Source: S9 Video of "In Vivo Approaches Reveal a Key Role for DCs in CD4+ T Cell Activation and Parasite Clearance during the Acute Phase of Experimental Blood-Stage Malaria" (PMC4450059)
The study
The authors deplete or image dendritic cells in mice infected with the rodent malaria parasite Plasmodium chabaudi, using confocal intravital microscopy of the spleen at several phases of infection.

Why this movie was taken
It is a magnified detail from S8 Video, showing the subcapsular red pulp of the surgically exposed spleen in a living, anaesthetised CD11c-YFP mouse. The mouse was injected i.p. five days earlier with 1 × 10^6 red blood cells infected with mCherry-expressing P. chabaudi (the pre-crisis phase, when parasitemia is growing), and filmed at a time of day when mature parasite stages predominate. Green: YFP+ cells (CD11c reporter, used to mark dendritic cells; some other phagocytes can also carry it). Red: mCherry parasites in infected red cells. Yellow: overlap of the two signals. Single panel; 28 µm depth in 4 µm Z-steps, shown at maximum colour intensity; about 19 s per frame, 100 frames, printed clock 0 to about 31.5 min. Scale bar 20 µm.

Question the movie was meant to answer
How do YFP+ cells and parasite-infected red cells behave towards each other in the red pulp at this phase of infection?

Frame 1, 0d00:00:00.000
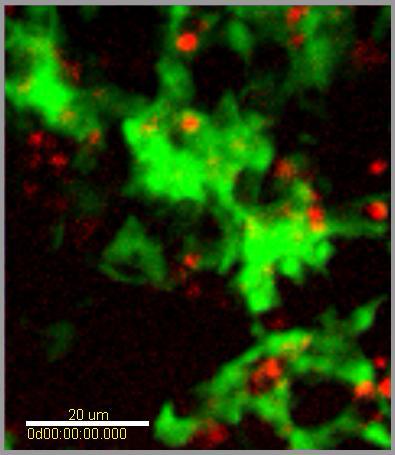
The red pulp is the spleen's blood filter: blood leaves open-ended vessels, percolates through a meshwork of macrophages, dendritic cells and reticular fibres, and must squeeze through sinus walls to return to circulation. Red cells carrying mature *P. chabaudi* are stiffer and antigenically altered, so phagocytes there can catch and engulf them. Dendritic cells can then process the parasite and present its antigens to T cells. This movie asks whether CD11c-YFP+ cells hold, sample or ingest infected cells while parasitemia is still rising.

At the start, the YFP+ cells already form a near-continuous network. Thick bodies bear short lobes and thin processes, some reaching across unlabelled spaces that probably hold uninfected blood, stroma or other leukocytes. Compact mCherry parasites about 3 µm across, probably mature stages, lie free in those spaces or against YFP+ margins. In the lower cell group, YFP+ cytoplasm surrounds an mCherry cluster roughly 5 µm wide, which fits a captured infected cell. Fainter specks overlapping YFP+ bodies could be ingested parasite remnants.

Because 28 µm of depth is collapsed into one plane, overlap may only mean one cell lies above another. Parasites that travel with a YFP+ cell would support capture; those drifting past would not.

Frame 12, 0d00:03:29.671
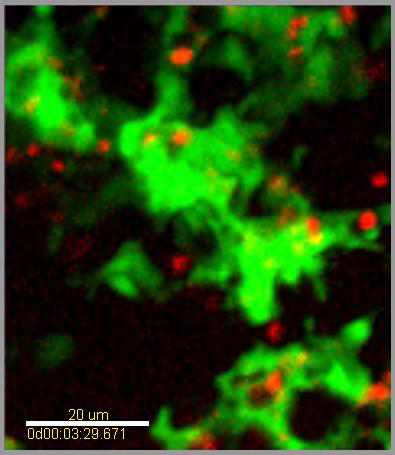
The YFP+ cells stay anchored and survey their surroundings by reshaping their edges, as actin-driven protrusion would allow. From about 1 min, the lower group raises a pointed process toward the lobe above it, then withdraws it by about 3 min. A thin filament grows from the underside of the upper cell and persists. The lower group's other arm keeps its knob and the fine thread trailing from it, while a dim flap beside it separates into a small island and fades, so different edges of one group turn over at different rates. The main bodies shift only with the tissue.

Most mCherry parasites keep their positions too, including those overlapping YFP+ bodies and the cluster within the lower group, which favours retention over passing blood flow. The parasite by the right-hand process shifts slightly closer, and YFP+ membrane now flanks it, possibly an early cup, though depth overlap could mimic this. At the far left, the small parasites outside YFP+ cells rearrange.

My earlier test was too simple: several apparently free parasites also stay put, perhaps held by unlabelled macrophages or stroma, so shared position alone does not show capture by YFP+ cells.

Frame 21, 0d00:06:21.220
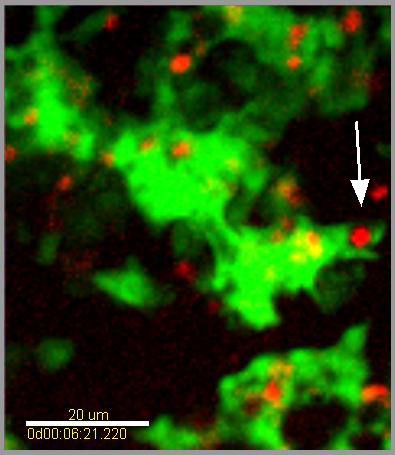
The YFP+ cell with the right-hand process appears to be enclosing the parasite flagged by the authors' arrow. After allowing for the tissue's slight drift, the mCherry body moves roughly 1-2 µm toward the cell body, into a cleft between two YFP+ prongs. The cleft is still open at its outer end, so this strengthens the idea of an early phagocytic cup. Actin probably pushes the prongs outward while receptors bind the infected red cell, but complete engulfment is not shown.

Beneath the same arm, the thin filament gives way from about 4.5 min to a dim, broad sheet about 8 µm across. This could be a sampling veil like those known from dendritic cells, or a dim cell entering from another depth.

The parasite between the two cell groups draws nearer the lower one, fades after about 5.4 min and is gone by 6.3 min. Uptake, release into blood flow or loss from the imaged depth would all fit. The cluster within the lower group stays put.

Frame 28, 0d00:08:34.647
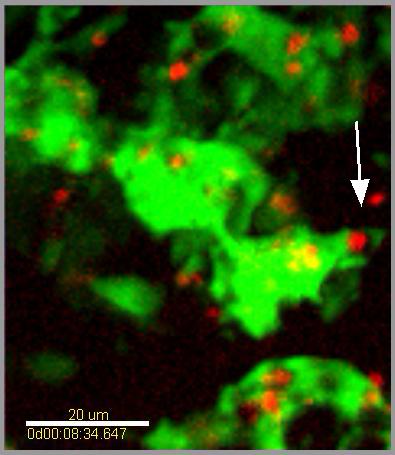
The lower YFP+ cell group takes back the right-hand arm it has held toward the cell above since the start. The arm shrinks from about 7 min, is a stub by 7.6 min and leaves a smooth, domed margin by 8.6 min. Having raised and withdrawn a briefer process on its other side earlier, the group probably probes repeatedly through cycles of actin assembly and contraction. Close to where the parasite between the groups had faded, an mCherry focus appears just inside this margin at about 7 min; by 8.6 min an extra body lies deeper in the group, above the retained cluster. Delayed uptake of that parasite would fit, but its identity is lost across the gap. On the group's right edge, the elongated mCherry body overlaps YFP+ cytoplasm, then resolves into a part that stays there and a redder part just outside. This could be partial uptake, or two parasites moving apart in depth.

The arrowed parasite stays lodged in its cleft, but the lower prong shortens by roughly 2 µm and the cup does not visibly close. The pull inward has stalled, so stable tethering now fits as well as engulfment.

Left of the central cell, a dim YFP+ extension lengthens toward an mCherry body, which becomes orange and appears double, suggesting contact or sampling.

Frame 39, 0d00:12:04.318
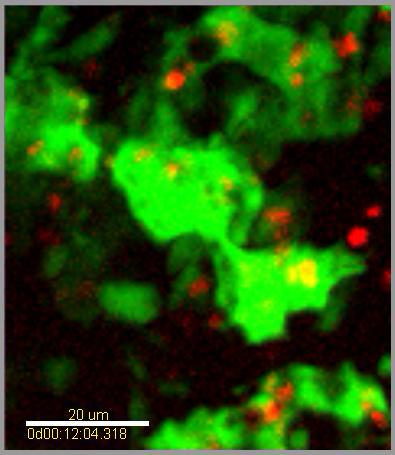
The YFP+ cell loosens its hold on the arrowed parasite, so the early cup opens instead of closing. Its thin outer prong is still present at about 10.2 min but has largely gone by 10.8 min, and YFP+ membrane, which flanked nearly half of the mCherry body at 9.8 min, no longer borders it at 10.5 min. By 12 min the parasite, undiminished, lies roughly 2-3 µm farther from the cell after allowing for the cell's own movement. The lower prong remains as a pointed, ridged arm. Yet the gap to the YFP+ margin is only about 1 µm, and a rim of unlabelled red cell probably surrounds the parasite, so the red cell's surface may still touch the cell. A cup that failed to close with some adhesion left fits as well as full release; local blood flow or an unlabelled cell could have pulled the parasite outward.

The cluster inside the same cell stays put, becoming more compact and losing its separate redder part. Phagosomes gathering or fusing would fit, as would overlap in depth. Above it, mCherry specks now reach from the cell's margin toward the elongated body, perhaps fragments being sampled.

Beneath the arm, the veil narrows. The arched cell at the bottom turns its smooth dome into separate lobes while keeping most of its parasites, so active remodelling need not release cargo.

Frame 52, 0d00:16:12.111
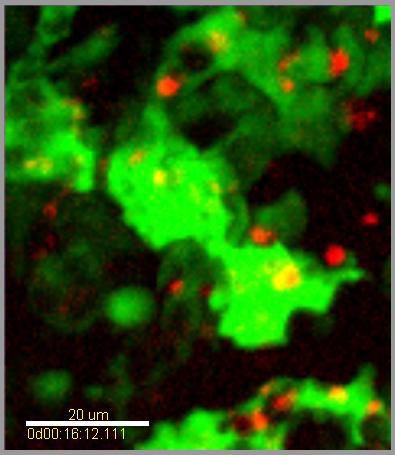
The YFP+ cell closes in again on the arrowed parasite. After allowing for tissue drift, the mCherry body moves roughly 3 µm back toward the cell and comes to rest just above its pointed arm, with faint YFP+ membrane along its outer flank by 16.2 min. A free parasite nearby moves only with the tissue, so bulk flow alone explains this poorly. The red cell's unlabelled rim could have bridged the narrow gap throughout, so a contact never wholly broken may simply be tightening; a retracting membrane tether too thin to resolve, or an unlabelled cell pushing, would also fit. The parasite remains bright and outside, so this is renewed sampling, not uptake.

The elongated body above the same cell also draws in, rounding up against its upper margin. Specks once outside now overlap YFP+ cytoplasm beside the retained cluster, which fits fragment uptake or depth overlap. The veil beneath the arm fades as the arm's base broadens.

In the arched cell, scattered mCherry signal condenses into a rounder focus and shifts inward, as phagosome transport would produce, while a new process rises from its margin. A YFP-excluding space about 3-4 µm wide opens around another of its parasites by about 15 min, probably a vacuole or a gap between cell lobes.

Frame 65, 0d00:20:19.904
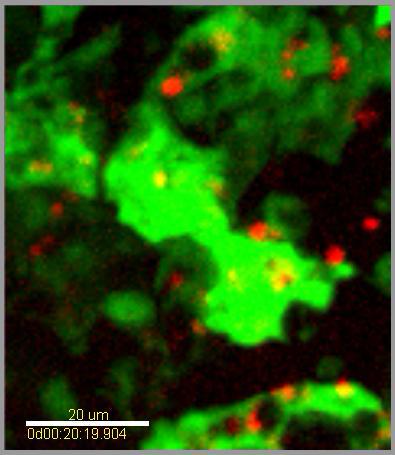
The YFP+ cell keeps the arrowed parasite tethered without engulfing it. The gap between them closes by about 18.4 min, and the mCherry body then rests against the arm's bright tip, which joins the cell through a dimmer neck. The body stays round and bright while the arm shortens slightly, so adhesion is stable but no cup is visible.

Inside the same cell, the retained cluster breaks into a patchy, weaker signal, and a YFP-excluding spot opens beside it from about 17.5 min. A swelling phagosome or vacuole with cargo separating or being degraded would fit, as would a shift in depth. The compaction I linked to phagosome fusion did not last.

The arched cell shortens its new process by about 17.5 min but keeps a pointed corner until about 20 min, when its margin smooths. Its mCherry focus moves back outward to that margin, so the earlier inward shift was not one-way phagosome transport. Its YFP-excluding space widens to about 4 µm and empties as the mCherry signal shifts to the upper rim, as a vacuole could do if cargo moved or changed depth. A parasite on its right edge slides along the margin and is lost among other specks. From about 18 min a small, dim, round YFP+ body lies beside it, probably a process tip or a passing leukocyte.

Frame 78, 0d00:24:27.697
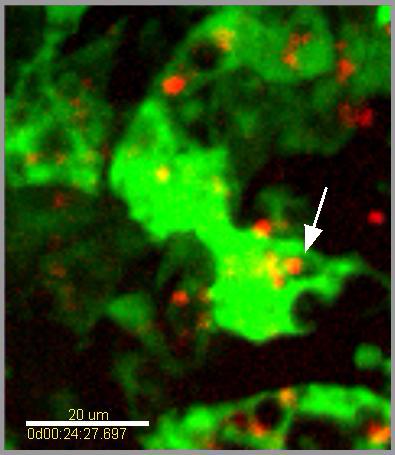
The YFP+ cell turns its long tethering into probable engulfment of the arrowed parasite. From about 20.5 min the mCherry body moves steadily inward, roughly 7 µm in 4 min, away from the arm's tip and into the notch at its base. A dim YFP+ fold spans the notch's outer side from about 23 min, and by 24.5 min the parasite lies beside the retained cluster with YFP+ cytoplasm all around it in projection. Actin-driven membrane extension with actomyosin traction would explain this steady pull. It dims on the way in and then regains signal, so a change in depth rather than digestion is likely; membrane sealing is unproven.

The same cell extends a thin process from its arm and hooks its lower corner around an unlabelled space.

In the arched cell, a marginal mCherry focus disappears by about 22 min and one appears deeper by 23 min, possibly the same cargo moving inward. On the far side of the open space, a dimmer YFP+ cell holds a granular mCherry body 4-5 µm wide at its margin, half over the cell and half outside, as a red cell adhering to its edge would lie.

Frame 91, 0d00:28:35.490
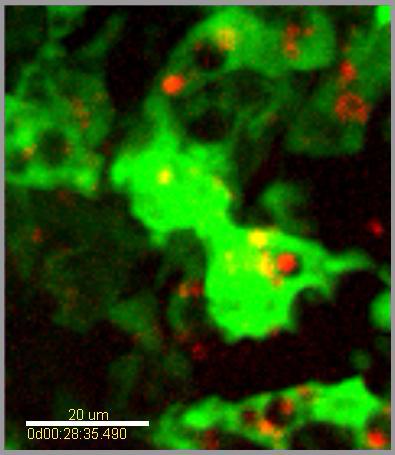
The YFP+ cell now appears to have engulfed the arrowed parasite. The body stays beside the retained cluster while YFP+ cytoplasm fills the gap on its outer side, and by about 27 min it sits within a dark, YFP-excluding rim, as expected for a phagosome 4-5 µm wide. It turns redder because less YFP overlies it, so a deep cup still open above or below remains possible. Its bright, round form shows no sign of digestion yet.

The same cell draws in a second target. The mCherry body on its upper margin becomes strongly YFP-overlapping by about 26 min and then shifts 1-2 µm inward, suggesting another uptake or membrane spreading across it. A spike lowered from the cell's arm at 26.7 min mostly retracts, so failed and successful probes run side by side.

The dimmer YFP+ cell spreads over its granular mCherry body: YFP borders about a quarter of it at 24.8 min and about two thirds by 28.6 min, which fits membrane advancing round an adherent red cell or the two moving into the same depth.

In the arched cell, an mCherry focus passes from the rim of a YFP-excluding space into it by about 27 min, probably cargo in a vacuole, while a pointed process rises from its margin.

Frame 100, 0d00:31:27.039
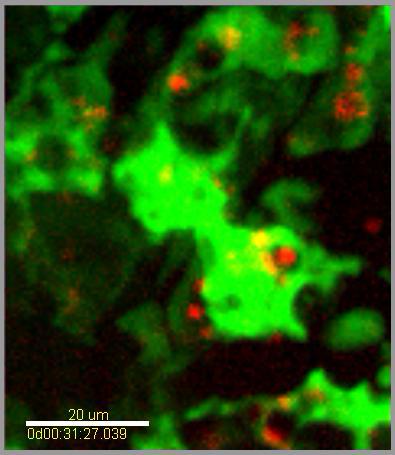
The YFP+ cell keeps the arrowed parasite through the end of the recording: the round body stays inside its YFP-excluding rim beside the retained cluster and follows the cell's small movements. This strengthens the case for engulfment, with no sign yet of digestion, although a closed phagosome remains unproven. The second body also stays overlapped by YFP.

The dimmer YFP+ cell now surrounds its granular mCherry body: a band of YFP closes along the outer side, and by 31.4 min YFP borders it all round in projection. The body, about 5 µm wide and made of several spots, stays distinct, so a whole infected cell is probably being enclosed, perhaps a segmented schizont; overlap in depth remains possible.

Uptake does not stop the first cell from probing. From about 30.5 min its lower corner grows back into a point that curves round the same unlabelled space, while an mCherry body slides roughly 3-4 µm along its opposite flank, a possible new target. The upper cell raises a peak and a thin curved arm. A smooth, oval YFP+ cell moves in from the right by 31 min, so not every YFP+ cell here is anchored.

In the arched cell, the mCherry focus leaves the vacuole-like space for the YFP+ rim, weakening my reading of it as vacuole cargo.

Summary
The splenic red pulp filters blood slowly through a phagocyte meshwork, where YFP+ cells can catch infected red cells. Here the large YFP+ bodies stayed anchored and continually remodelled their edges, extending and withdrawing processes within minutes, probably by actin assembly and contraction. Many mCherry parasites stayed in or beside them throughout.

One cell's encounter with the arrowed parasite began with a cup that failed. Two prongs flanked it by 6.3 min, but the outer prong was largely lost by 10.8 min and the parasite lay 2-3 µm farther out by 12 min, across a gap of only about 1 µm. It drew back by 16.2 min, touched the arm by 18.4 min and was held there until about 20.5 min. It then moved roughly 7 µm inward in 4 min, with YFP+ cytoplasm around it by 24.5 min. From about 27 min to 31.5 min it stayed within a YFP-excluding rim, as expected for a phagosome. A second body became YFP-overlapping by about 26 min and was drawn in. Meanwhile a dimmer YFP+ cell spread round a granular mCherry body at its margin, bordering about a quarter of it at 24.8 min and all of it by 31.4 min. Probing continued to the end.

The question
Partly answered. YFP+ cells probe, tether, loosen, tighten and probably engulf infected red cells, and can continue probing afterwards. The clearest evidence is the arrowed parasite: flanked at 6:21, outside but close at 16:12, surrounded at 24:27, and rimmed by YFP+ cytoplasm at 31:27. Other parasites remained free or disappeared, so contact does not guarantee uptake.

The authors' movie of an uninfected spleen also shows fixed YFP+ cells reshaping their edges within minutes, so probing itself is not evidence of a response to infection. The depth projection cannot prove membrane closure. The movie shows neither digestion nor antigen presentation, and the CD11c reporter cannot exclude macrophages. A few captures in a selected field give no rate and no comparison with other phases or uninfected red cells.

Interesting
1. The parasite seemed to leave the cell and return (10-16 min), yet the gap was no wider than the unlabelled red cell rim might be. Contact may never have broken, letting weak binding mature into uptake, or a thin tether held it. Sure of the outward and inward movement, unsure of the contact between. Test: label red-cell and phagocyte membranes, fast 3D imaging, with receptor or actin inhibition.

2. A YFP-excluding rim, 4-5 µm across, surrounds the compact mCherry body (27-31 min). It may be the host red cell's unlabelled cytoplasm, meaning the whole infected cell was taken in, or phagosome fluid. The rim is clear; its content is a guess. Test: label red-cell membranes, add a pH-sensitive dye, and use correlative electron microscopy. mCherry tolerates acid, so its brightness alone says little about early digestion.

3. The body surrounded by the dimmer cell is about 5 µm wide and made of several spots, unlike the compact 3 µm parasites. It could be a segmented schizont: *P. chabaudi* makes about half the 12-18 merozoites typical of *P. berghei* [PMC6604315]. Parasite fragments inside a phagocyte are the alternative. Low confidence in the stage, moderate in the enclosure. Test: a DNA dye to count nuclei, with single depth slices to confirm that the membrane goes round it.

